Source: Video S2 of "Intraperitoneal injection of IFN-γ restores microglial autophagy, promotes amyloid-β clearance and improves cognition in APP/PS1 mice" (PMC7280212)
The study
The authors inject the cytokine IFN-γ into the abdomen of APP/PS1 mice, a model of Alzheimer's disease, and test whether it affects autophagy, amyloid-β (Aβ) and cognition. They also image microglia and Aβ in the living brain.

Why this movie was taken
It is the two-photon view of GFP-labelled cells and plaques in anaesthetised APP/PS1;CX3CR1-GFP+/- mice, imaged through thinned skull over the somatosensory cortex, typically about 150 µm below the brain surface. Green: CX3CR1-GFP cells, mainly microglia. Blue: Methoxy-X04, a dye that crosses the blood-brain barrier and labels Aβ plaques, injected into the tail vein one day earlier. Single panel, 25× water objective, 2× digital zoom. White arrowheads are drawn on the frames; the text does not explain them for this movie. Frame interval and scale bar length are not given, nor whether this mouse received IFN-γ. It is not stated whether frames step through time or depth.

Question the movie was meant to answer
How are the CX3CR1-GFP cells and their processes arranged relative to labelled Aβ, and what do they do there, if anything?

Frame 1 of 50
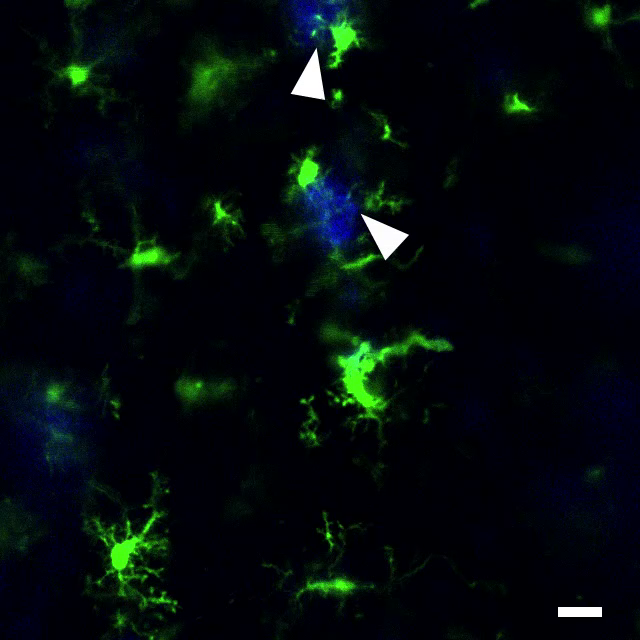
Microglia, the brain's resident phagocytes, share this patch of living cortex with extracellular Aβ plaques. CX3CR1-GFP fills their bodies and processes, while Methoxy-X04 binds the β-sheet fibrils of plaques, so soluble Aβ goes unseen. In healthy cortex, microglia space themselves out and survey the tissue by extending and retracting fine processes over minutes. In other amyloid models, they gather at plaques through receptors such as TREM2, wrap and compact the fibrils and take some up. The movie asks whether that contact is static or active here.

Both states seem to coexist now. Away from the marked plaques, one cell keeps a compact body with many branched processes, as expected of surveillance. At each arrowed plaque, a GFP-bright body with short, stubby processes sits against the edge; around the more central plaque, processes also lie on other sides, probably from several cells. This suggests plaque-associated, reactive microglia, though branches outside the focal plane would be missed. Another cell curves around a dark space, with Methoxy-X04 signal overlapping one end; that could be engulfed Aβ, a small deposit it touches, or overlap in depth. CX3CR1 also marks some macrophages, so its identity is less certain. A single frame cannot show recruitment, motility or uptake.

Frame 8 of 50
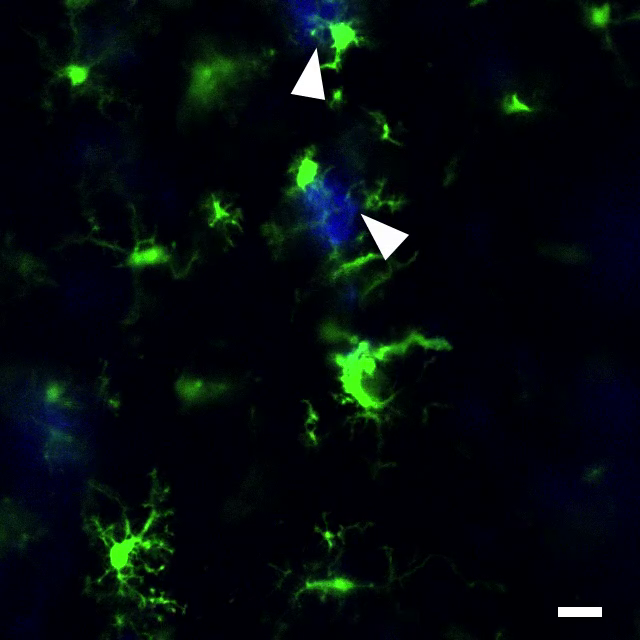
Microglia here appear to be remodelling their fine processes while their bodies stay anchored. Cell bodies and plaque outlines hold their positions, which favours a time series over a depth scan. Below the central plaque, a second thin process becomes clear beside the existing one, while fainter branches farther out fade. The cell at the upper plaque now has a lower process that bends toward the plaque side, and its body stays put. The ramified cell away from the marked plaques keeps its arbor, with only its tips changing.

Such tip movement fits actin-driven extension and retraction, known from surveying microglia in other work; if so, plaque contact has not frozen these cells. However, most of the change arrives in one step rather than gradually, so a slight focal shift could have revealed or hidden some branches. The plaques do not visibly shrink, and no cell body moves toward them, so neither clearance nor recruitment is shown.

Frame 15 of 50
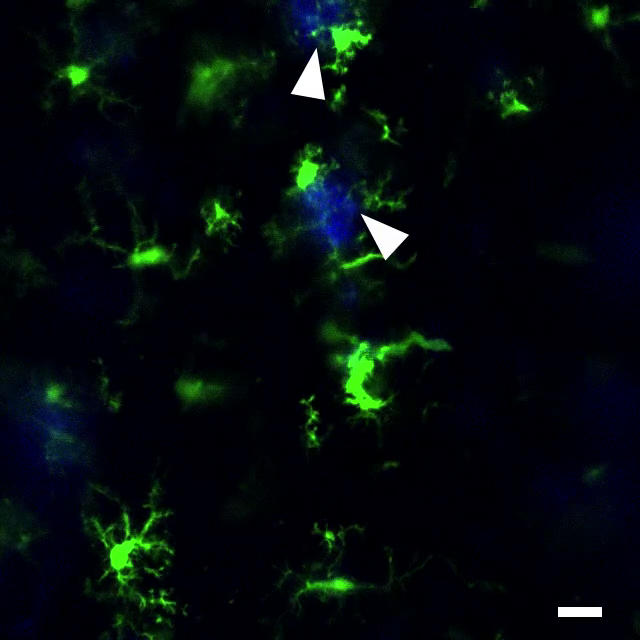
Microglia are reshaping locally, extending in some places and withdrawing in others, while plaque-associated bodies stay docked. The second process below the central plaque fades over several frames, so that contact zone looks transient; its neighbour persists as a sharper strand. The body at the central plaque now bears more fine projections, while the upper plaque's cell broadens away from the Aβ and its lower process changes shape. A cell away from both marked plaques also sprouts a fringe of fine branches, so this activity is not unique to plaque contact.

The curved cell loses width on its outer side and some lower branches, but keeps its long arm and hollow. Actin-driven turnover of protrusions probably underlies these changes. Their gradual course, beside the nearly unchanged ramified cell and blurred bodies, favours motility over a uniform focal shift, though small depth movements remain possible. The plaques keep their outlines, and the hollow shows no convincing gain of Methoxy-X04 that would indicate uptake.

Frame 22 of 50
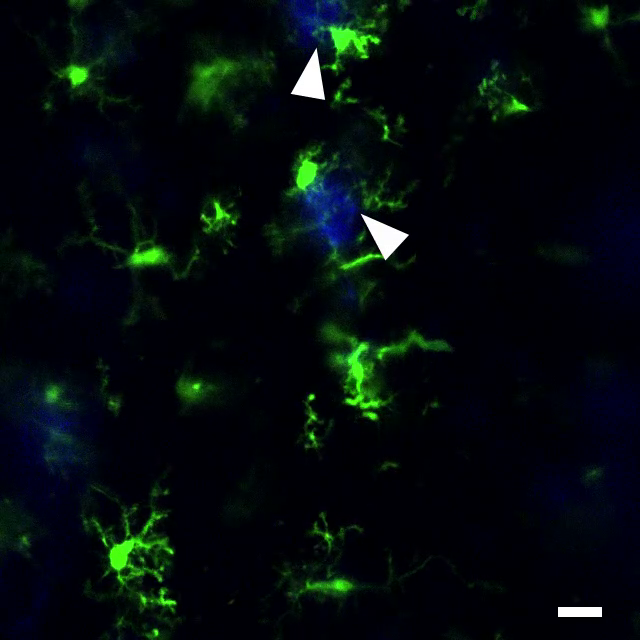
The curved cell is now reshaping most. Its thick body loses about a quarter of its width step by step and becomes an irregular strand, its lower end breaks into short pieces, and a gap opens beside the long arm, which itself persists. Probably the cell is redistributing cytoplasm and membrane through actin remodelling, with some of it leaving the thin optical plane; the gaps need not mean real fragmentation. The hollow loses its clear rim without filling with Methoxy-X04, which weakens the idea of an engulfing cup closing on labelled Aβ.

Elsewhere, microglia extend processes from anchored bodies, and two of them extend toward each other. The fringed cell away from the marked plaques spreads its branches toward the upper plaque's cell, which sends more projections away from its Aβ into the same dark gap. In one blurred cell, a point of GFP that had faded earlier brightens again, perhaps a process re-entering the plane.

A brief tissue movement alters the central plaque's lower edge for one frame, then reverses; the curved cell's thinning accumulates instead. Bodies stay docked. Both marked plaques keep their outlines, though their Methoxy-X04 signal is slightly dimmer than at the start.

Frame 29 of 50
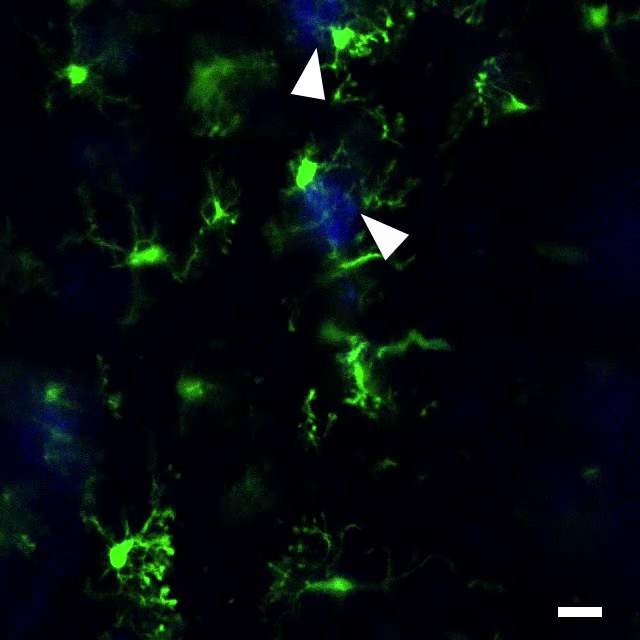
Microglia away from the marked plaques now reshape as strongly as those touching them, and in a consistent direction. The ramified cell, the steadiest so far, crowds branches with rounded tips on the side facing the elongated cell. The elongated cell sends a beaded fringe back toward it, so the dark gap between them narrows by about a fifth. The fringed cell likewise advances knob-tipped branches toward the upper plaque's cell, whose projections keep coming out to meet them. One upper branch of the ramified cell is missing but was present a frame earlier, and a brief tissue movement disturbs these scan lines, so I do not count it as retraction.

In other work, undirected surveillance gives no net movement toward a point, whereas processes converge on focal injury, and ATP acting through P2Y12 gives them bulbous tips (PMC7769883). A shared attractant is therefore plausible here, but no source is visible.

The star-shaped cell lengthens its processes toward a neighbour, a fine branch becomes clear along the central plaque's upper edge, and the curved cell loses more of its lower end. One blurred cell's GFP point spreads into a streak; another gains a sharp knob. Bodies remain docked. The marked plaques keep their outlines, but their Methoxy-X04 signal is about 13–20% below its starting level, while the unmarked deposit is not dimmer. Bleaching of in-focus dye or a small depth drift could do this, so it is not evidence of clearance.

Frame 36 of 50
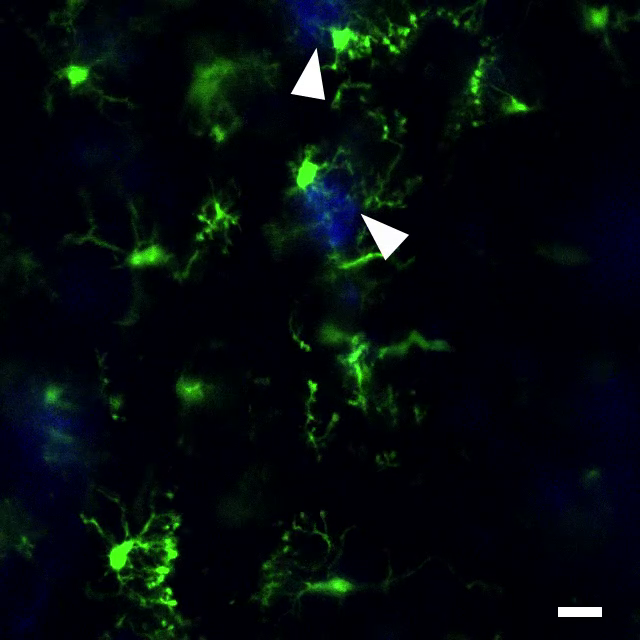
Microglia keep rebuilding their arbors around fixed bodies, and several now gather protrusions on the side facing a neighbour. The dark gap between the ramified and elongated cells narrows further, as does the one between the fringed cell and the upper plaque's cell, whose branches still reach away from its deposit. The fringed cell's beads condense into a brighter row. This steady approach fits a cue shared by neighbours better than undirected surveillance, but the cue itself is unseen.

A thin process near the curved cell lengthens steadily and ends in a swollen tip, while short pieces beside it join into a continuous hooked branch. Some apparent fragments are therefore probably parts of processes crossing the focal plane. The small star-shaped cell replaces a few slender processes with a rosette of short branches. The elongated cell's fringe and the ramified cell's branches outline dark, rounded spaces; they may be skirting unlabelled cells or forming cups, but no cargo is labelled.

A fine strand now links GFP branches between the plaques to those along the central plaque's far edge, perhaps as one arbor. The curved cell's body thins further, and its long arm keeps its outline but has lost nearly half of its starting GFP signal. Neither marked plaque visibly shrinks, so the activity is remodelling rather than demonstrated clearance.

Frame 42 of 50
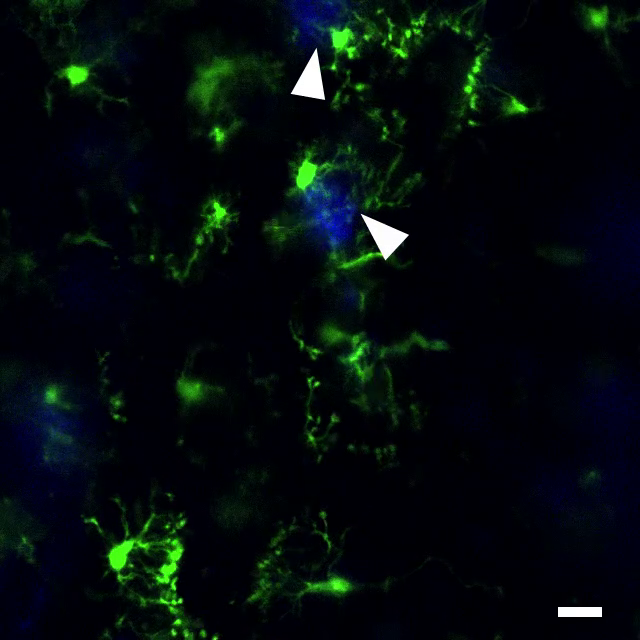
One GFP-labelled cell beside the small star-shaped microglia largely drops out of view, the first exception to the fixed bodies described earlier. Its body dims over three frames to a small GFP point, which is still there, and its thick lower process goes with it, while a side branch and an upper branch keep their GFP. A tissue movement that briefly blurs other cells in this interval falls in different scan lines, so it does not explain the loss. The body may have left the optical plane; rupture is also possible, although it should drain cytosolic GFP from branches still joined to the body. No spreading debris or engulfment settles the matter.

The star-shaped cell keeps its process toward the vacated site and folds its rosette into a small ring. The ring looks closed at this moment, but the central plaque brightens abruptly in the same scan lines, so tissue movement probably alters both. It resembles a cup formed by actin-driven ruffling, but no labelled cargo is seen inside.

The facing fronts continue to approach each other: the gap between the ramified and elongated cells is now little more than half its starting width. Near Aβ, the upper plaque's cell spreads toward the beaded fringe, and fine strands multiply along the central plaque's upper and far edges. Neither marked plaque visibly shrinks.

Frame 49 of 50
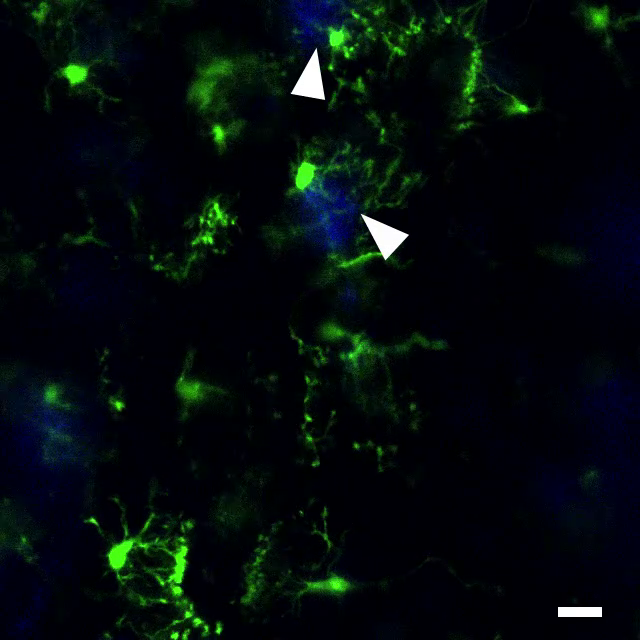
Microglia are consolidating scattered protrusions into dense fronts that face each other across dark gaps. Beads in the fringe near the upper plaque's cell merge into an almost continuous band, and the ramified cell gathers knobbed branches into a thick bar while its upper branches thin. The elongated cell's fringe narrows to a row facing that bar, and their gap is now under half its starting width. The upper gap has stopped closing, because branches from the upper plaque's cell dim and no longer advance. Actin remodelling probably bundles or flattens the processes; the mutual approach suggests a shared attractant, such as ATP from stressed or damaged tissue, but a vessel or other unlabelled structure could also align them.

The star-shaped cell's ring partly fills and then breaks up into a loose tuft, which favours transient ruffling over uptake. Beside it, the process toward the vanished neighbour grows a brighter tip that reaches almost to the GFP point left there, as if inspecting it; the body does not return.

At the central plaque, fine branches along the upper and far edges form a denser mesh while the body stays docked. Both marked plaques keep their outlines while their Methoxy-X04 signal is now about a quarter to a third below its start; the unmarked deposit hardly changes. The movie supports motile processes beside Aβ, not demonstrated uptake, and cannot attribute either to IFN-γ.

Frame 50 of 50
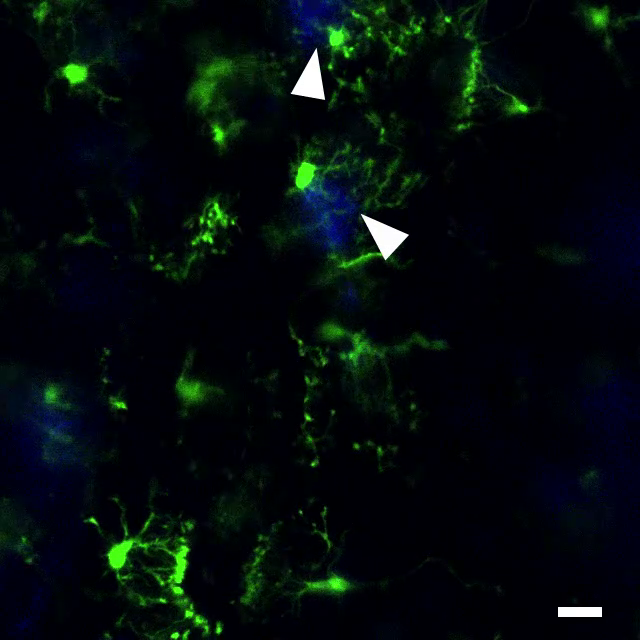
Microglia hold the arrangement they had one frame earlier. The ramified cell keeps its thick bar, the elongated cell keeps the fringe facing it, and the fine mesh along the central plaque's upper and far edges persists around a docked body. Small differences in branch tips, and in the shape of a GFP-bright spot near the unmarked Methoxy-X04 deposit, are no larger than ordinary frame-to-frame variation. The dense fronts therefore outlast a single frame, as expected if actin-driven remodelling builds them over many frames, but one step cannot show whether they are stable.

Motile processes lie close to Aβ, and at this resolution touching cannot be told from near approach. Both marked plaques keep their outlines, and Methoxy-X04 does not visibly move into a cell, so uptake remains undemonstrated.

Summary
Microglia survey cortex by extending and retracting actin-driven processes from slow-moving bodies, and in other amyloid models they gather at plaques and wrap fibrils. Most bodies and both plaques keep their positions while processes advance gradually, so the frames almost certainly step through time, though the interval is unknown. At frame 1, GFP-bright bodies sit beside both marked plaques, while other cells have branched or sparse arbors. By frame 15, branches change near and away from Aβ. From about frames 15–22 the change becomes directed: the fringed cell and the upper plaque's cell grow toward each other, followed by the ramified and elongated cells. By frame 29 the tips are knobbed, and by frames 42–50 they form dense facing fronts, while a mesh thickens beside the central plaque. The curved cell thins from about frame 13. The star-shaped cell's neighbour loses its visible body over frames 37–39, leaving a GFP point to the end. Brief tissue movements disturb bands of scan lines in single frames (16, 26, 29, 37, 42) and should not be read as cell behaviour.

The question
The movie answers this partly. GFP-labelled cell bodies lie against both marked plaques from frame 1 to frame 50, with processes on several sides of the central one. These cells are not static: fine processes multiply near the central plaque (frames 29, 42 and 50), while the upper plaque's cell extends mainly away from Aβ. Cells away from the marked plaques remodel at least as strongly, so Aβ need not be the cause. No recruitment of bodies, shrinkage of plaque outlines or movement of Methoxy-X04 into a cell appears. The dye signal in both marked plaques falls by about a quarter to a third, while the unmarked, blurred deposit hardly changes; bleaching of in-focus dye or slow depth drift could explain this, so it does not show clearance. True contact, uptake and any effect of IFN-γ remain unresolved, as do soluble Aβ and deposits outside the optical plane.

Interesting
1. Neighbouring arbors converge. The dark gap between the ramified and elongated cells shrinks to under half its width, mostly after frame 22, and a second gap, between the fringed cell and the upper plaque's cell, narrows until about frame 42. In other work, surveillance without injury shows no net direction, whereas processes converge on focal injury, and ATP acting through P2Y12 gives them bulbous tips (PMC7769883). The convergence is clear, the cause is not: imaging damage, local ATP, or a vessel or other unlabelled structure could shape it. Lower laser power, P2Y12 blockade, an ATP sensor and a vessel dye would separate these.

2. The upper plaque's cell grows processes away from Aβ. Its GFP-bright core first broadens, to about frame 18, then falls below its starting size by frame 50, when the outgrowth is also dimming. Membrane may shift from body to branches, or other cells may contribute. I am moderately sure of the outgrowth and unsure of its source. Sparse membrane labelling and volumetric imaging would test it.

3. The curved cell's slow thinning and the neighbour's fast loss (frames 37–39) may have different causes. Departure from the plane could explain both, and branches of the neighbour that keep their GFP argue against simple rupture. Yet a nearby process then grows to the remaining GFP point (frames 43–50), as it might toward a damaged cell. Full z-stacks with a second cytosolic label and a death dye would decide.

